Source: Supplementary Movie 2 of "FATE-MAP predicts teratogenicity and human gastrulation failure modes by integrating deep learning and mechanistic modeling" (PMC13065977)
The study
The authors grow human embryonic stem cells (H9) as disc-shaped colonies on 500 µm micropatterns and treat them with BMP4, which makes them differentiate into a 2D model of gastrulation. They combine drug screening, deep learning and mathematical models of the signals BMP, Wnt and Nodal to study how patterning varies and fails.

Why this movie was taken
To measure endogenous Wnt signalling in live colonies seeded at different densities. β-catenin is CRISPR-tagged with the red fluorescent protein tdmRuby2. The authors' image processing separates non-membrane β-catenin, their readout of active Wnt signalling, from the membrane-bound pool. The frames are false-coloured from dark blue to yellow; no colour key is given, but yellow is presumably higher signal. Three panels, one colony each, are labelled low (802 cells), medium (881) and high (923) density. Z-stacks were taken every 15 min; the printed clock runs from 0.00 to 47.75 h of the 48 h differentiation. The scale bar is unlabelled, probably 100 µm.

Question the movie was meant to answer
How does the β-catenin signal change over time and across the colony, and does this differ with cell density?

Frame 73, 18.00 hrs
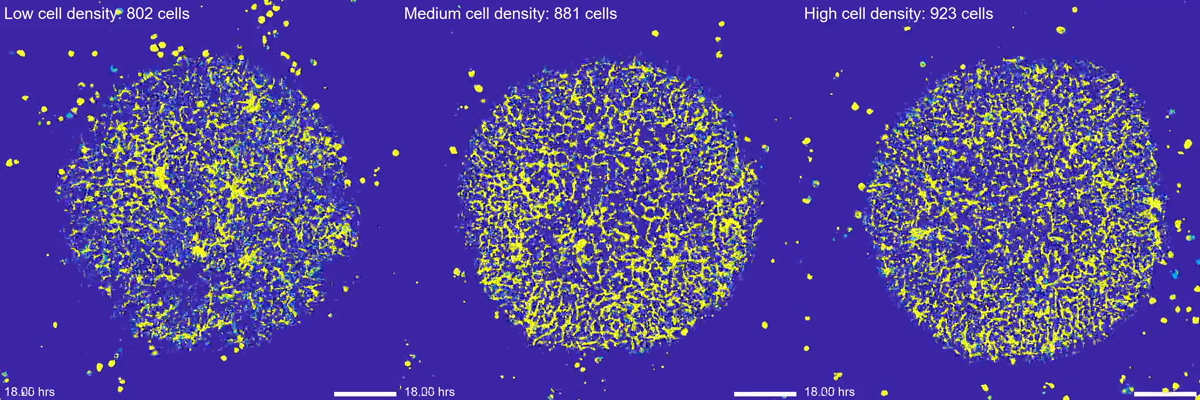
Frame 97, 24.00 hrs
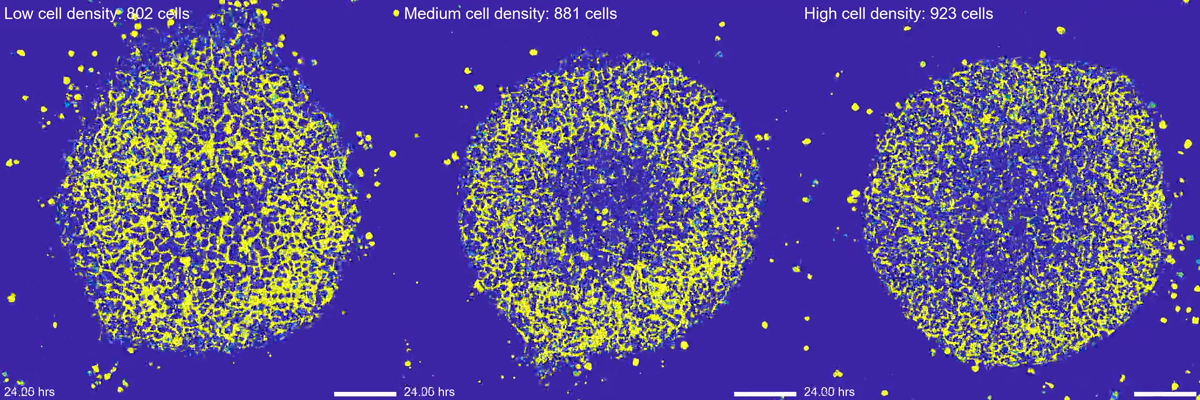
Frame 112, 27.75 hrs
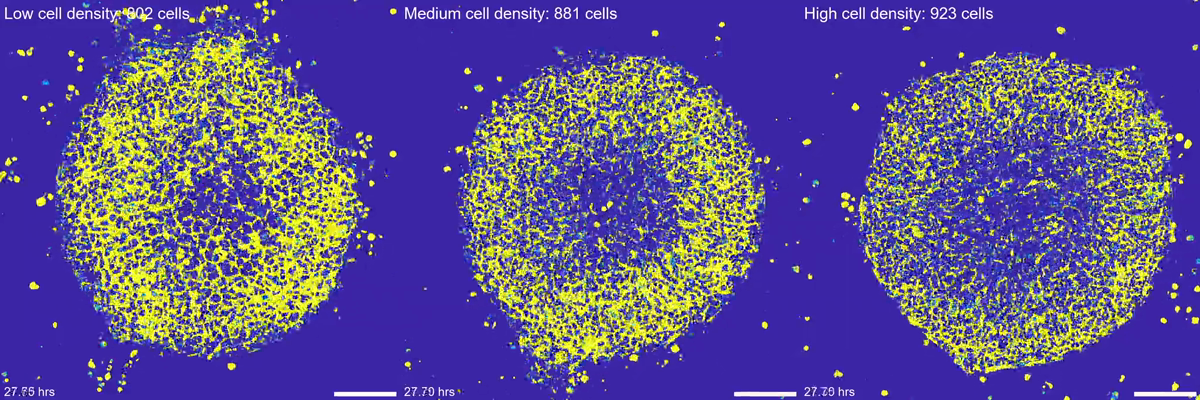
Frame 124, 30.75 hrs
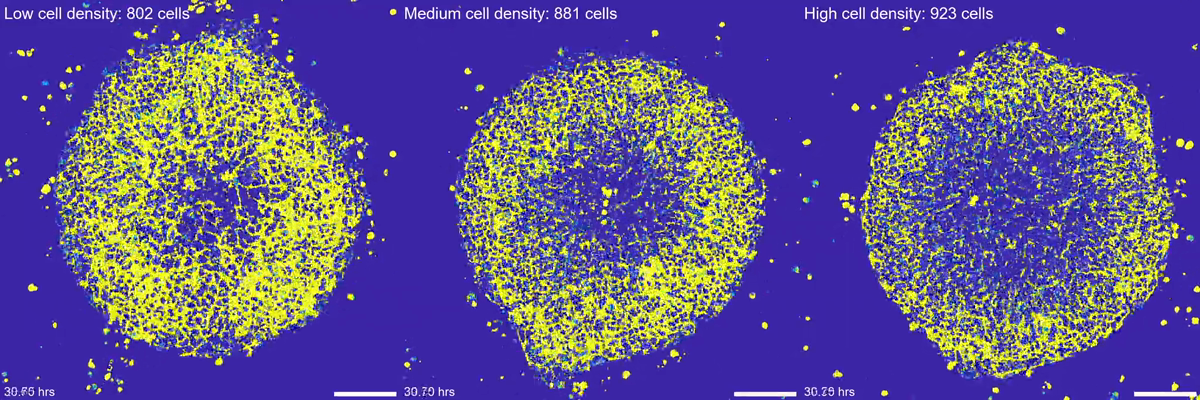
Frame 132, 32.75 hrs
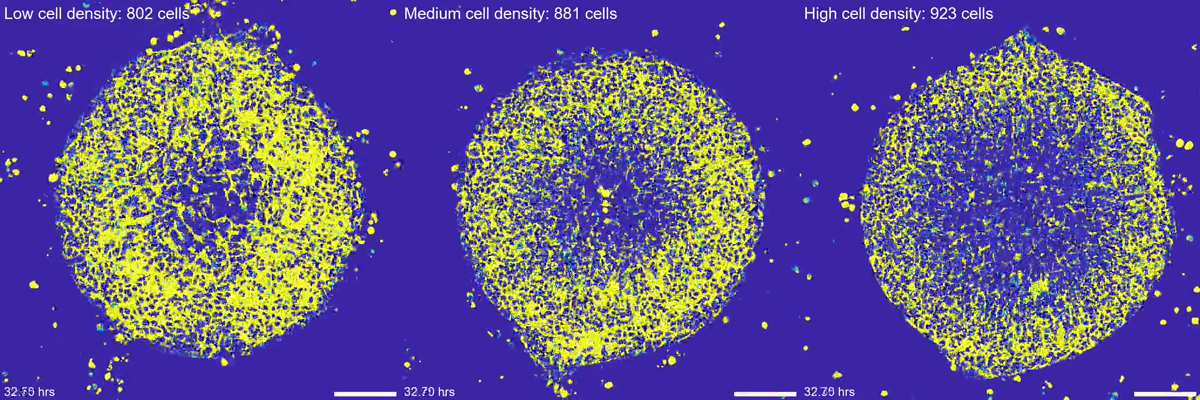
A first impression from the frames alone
Within one colony, the sector that builds mesh first later carries the least β-catenin filling. Seen: at about 17.5-20 h (frames 71-82) the sector that is upper left in the close-ups already has regular polygonal outlines, while the opposite flank and the side with the last gap still hold coarse clusters and open areas. From about 34 to 42 h this is reversed: the early sector is the fine, weakly filled mesh that grades into the core, and the late-closing sides are the solid flank. Inference: the ranking between colonies (earlier mesh, less later central signal) may recur inside one colony, where medium, BMP dose and clock time are shared. Early junction maturation could locally restrict access of BMP or Wnt to basolateral receptors. Limits: this is one colony, cells may move between sectors over 15-20 h, and the medium and high colonies do not clearly repeat it; their early patches partly overlap later strong sides.

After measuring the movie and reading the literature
Early-meshing sector later dims, in one colony
In one of three stem-cell colonies, the sector that first forms a neat cell mesh later has the weakest β-catenin signal, but it first fills as strongly as the rest and the other two colonies mostly lean the opposite way, so three colonies give no support for a general rule and the cause is untested.

The decisive tests cannot be run here: more low-density colonies, nuclei, junction or BMP reporters, and raw masked β-catenin. What follows is 3 colonies, one per density.

The reader's contrast is there in 1 of 3. In the low-density colony the upper-left sectors mesh first, at 18.75 h against 19.25-23.5 h elsewhere, and at 34-42 h they rank lowest of twelve in bright coverage: 0.57-0.58 against 0.64-0.80. The three earliest sectors average 0.64-0.65 later and the three latest 0.75-0.76, by each clock used. Sectors turn at most 14° over the period tracked, so this is largely the same tissue, although single cells were not followed.

As a rule it fails. Across all twelve sectors no clock predicts the later signal (p 0.17-0.71), the third-earliest sector always ends bright, and the outer ring shows nothing. The high colony goes the other way by all three clocks; the medium colony does so by two, with the gap clock leaning the reader's way. Those opposite trends are partly circular, because outlines count as coverage.

The time course also speaks against simple early shielding from ligand. The early sector fills as much as its neighbours up to 31 h (0.67 vs 0.66), then falls while 8 of 12 sectors rise; the difference is about half as large by 45-48 h. At 24.5-27 h early closure goes with more coverage in all three colonies. A delayed effect of junctions is not excluded.

The dip's cause is untested. It coincides with tissue packing: the upper left keeps its area (0.94-1.05) while the opposite side spreads (1.22-1.45), and its mesh becomes the finest in the colony. But that link does not beat a rotation null and is missing in the other two colonies. Display is a further limit: the movie is saturated and keeps junction outlines, unlike the masked Fig. 4e.

The paper does not report this. It analyses radial averages and shows this colony at 3, 30 and 47 h, skipping most of the dip; Supp. Fig. 9 relates BRA to total cell number. The nearest work, PMC9867713, shows that locally disrupted junctions permit BMP4 and activin sensing but do not change WNT3A response; PMC6814242 excluded colonies with non-radial density. What remains is one irregular, sparse colony. Testing needs sector closure time, local cell number and masked β-catenin across the 24 colonies the authors imaged.

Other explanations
1. Early junction maturation shields basolateral BMP/Wnt receptors (first reader): about 10%, untested (no junction or BMP reporter). For: the contrast in the low colony; junction integrity limits BMP4/activin sensing elsewhere. Against: equal or higher filling up to 31 h; 2 of 3 colonies mostly opposite; epithelial integrity did not alter WNT3A response in PMC9867713. A delayed effect of shielding is not excluded.
2. Locally higher seeding density makes a sector close first and signal less, copying the colony-level rule: about 15%, untested (no nuclei). For: the paper's density rule; late fine mesh. Against: around closure (frames 76-92) spacing at 135-165° is 6.13-6.15 px, towards the low end but inside the colony's 6.05-6.51; counts nearly flat.
3. Display or projection effect as sole cause: about 10%. The movie saturates and keeps outlines and debris, whereas Fig. 4e panels are disc-masked without the clean mesh, so coverage mixes junctional and free β-catenin; finer or out-of-focus cells could lower it. Not testable without raw stacks.
4. Bright flank made of cells from the early sector: unlikely as the main cause; bulk sector turning is at most 14°. Single cells were not tracked.

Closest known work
- PMC9867713 (nearest; passages opened): within one hPSC sheet, areas of disrupted tight junctions sense BMP4/activin and become BRACH+; positive fraction falls with distance from them. Same: local junction state vs mesendoderm within a sheet. Differs: GPC4 knockdown, fixed staining, no closure timing, WNT3A response unaffected.
- PMC6814242 (passages opened): GFP-β-catenin hESC discs after BMP4, radial wave of non-membrane β-catenin; excludes circular colonies with non-radial density, so uneven colonies are a recognised nuisance. Differs: radial averages only.
- PMC12713756 (passages opened): higher seeding density brings the WNT competence window earlier. Differs: density varied between cultures, no sectors.
- PMC13065977 (source, opened): between-colony inverse density-Wnt rule; cites Etoc et al. on density and receptor access.
- PMC6176930 (abstract opening only): confinement and asymmetric brachyury in mouse ES cells.
What is left as new: only the single-colony observation of early mesh, normal filling, then a regional dip. Five searches found no test of closure time against later signal.

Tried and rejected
- Three closure clocks: none predicts late signal across all sectors of the low colony, though the extreme thirds differ in the reader's direction.
- Threshold 0.75 gives no closed polygons in the low colony and, in the inner ring, the high one, so it is uninformative there.
- Dark-minima counts as density proxy: nearly flat, 6.9-8.8 per 1000 px, too insensitive.
- Drift, large sector movement, duplicated frames: not found.
- Compaction as a general cause: strong in the low colony only, not beyond the rotation null.
- Rotation nulls have few independent samples, so non-significance alone is weak. In the high colony the sector relation passes (p 0.04, opposite sign), but its patch version is not extreme in the rotation test (P(<=obs) 0.94; medium 0.89).
- About nine closure/late tests were run without correction for multiple testing.

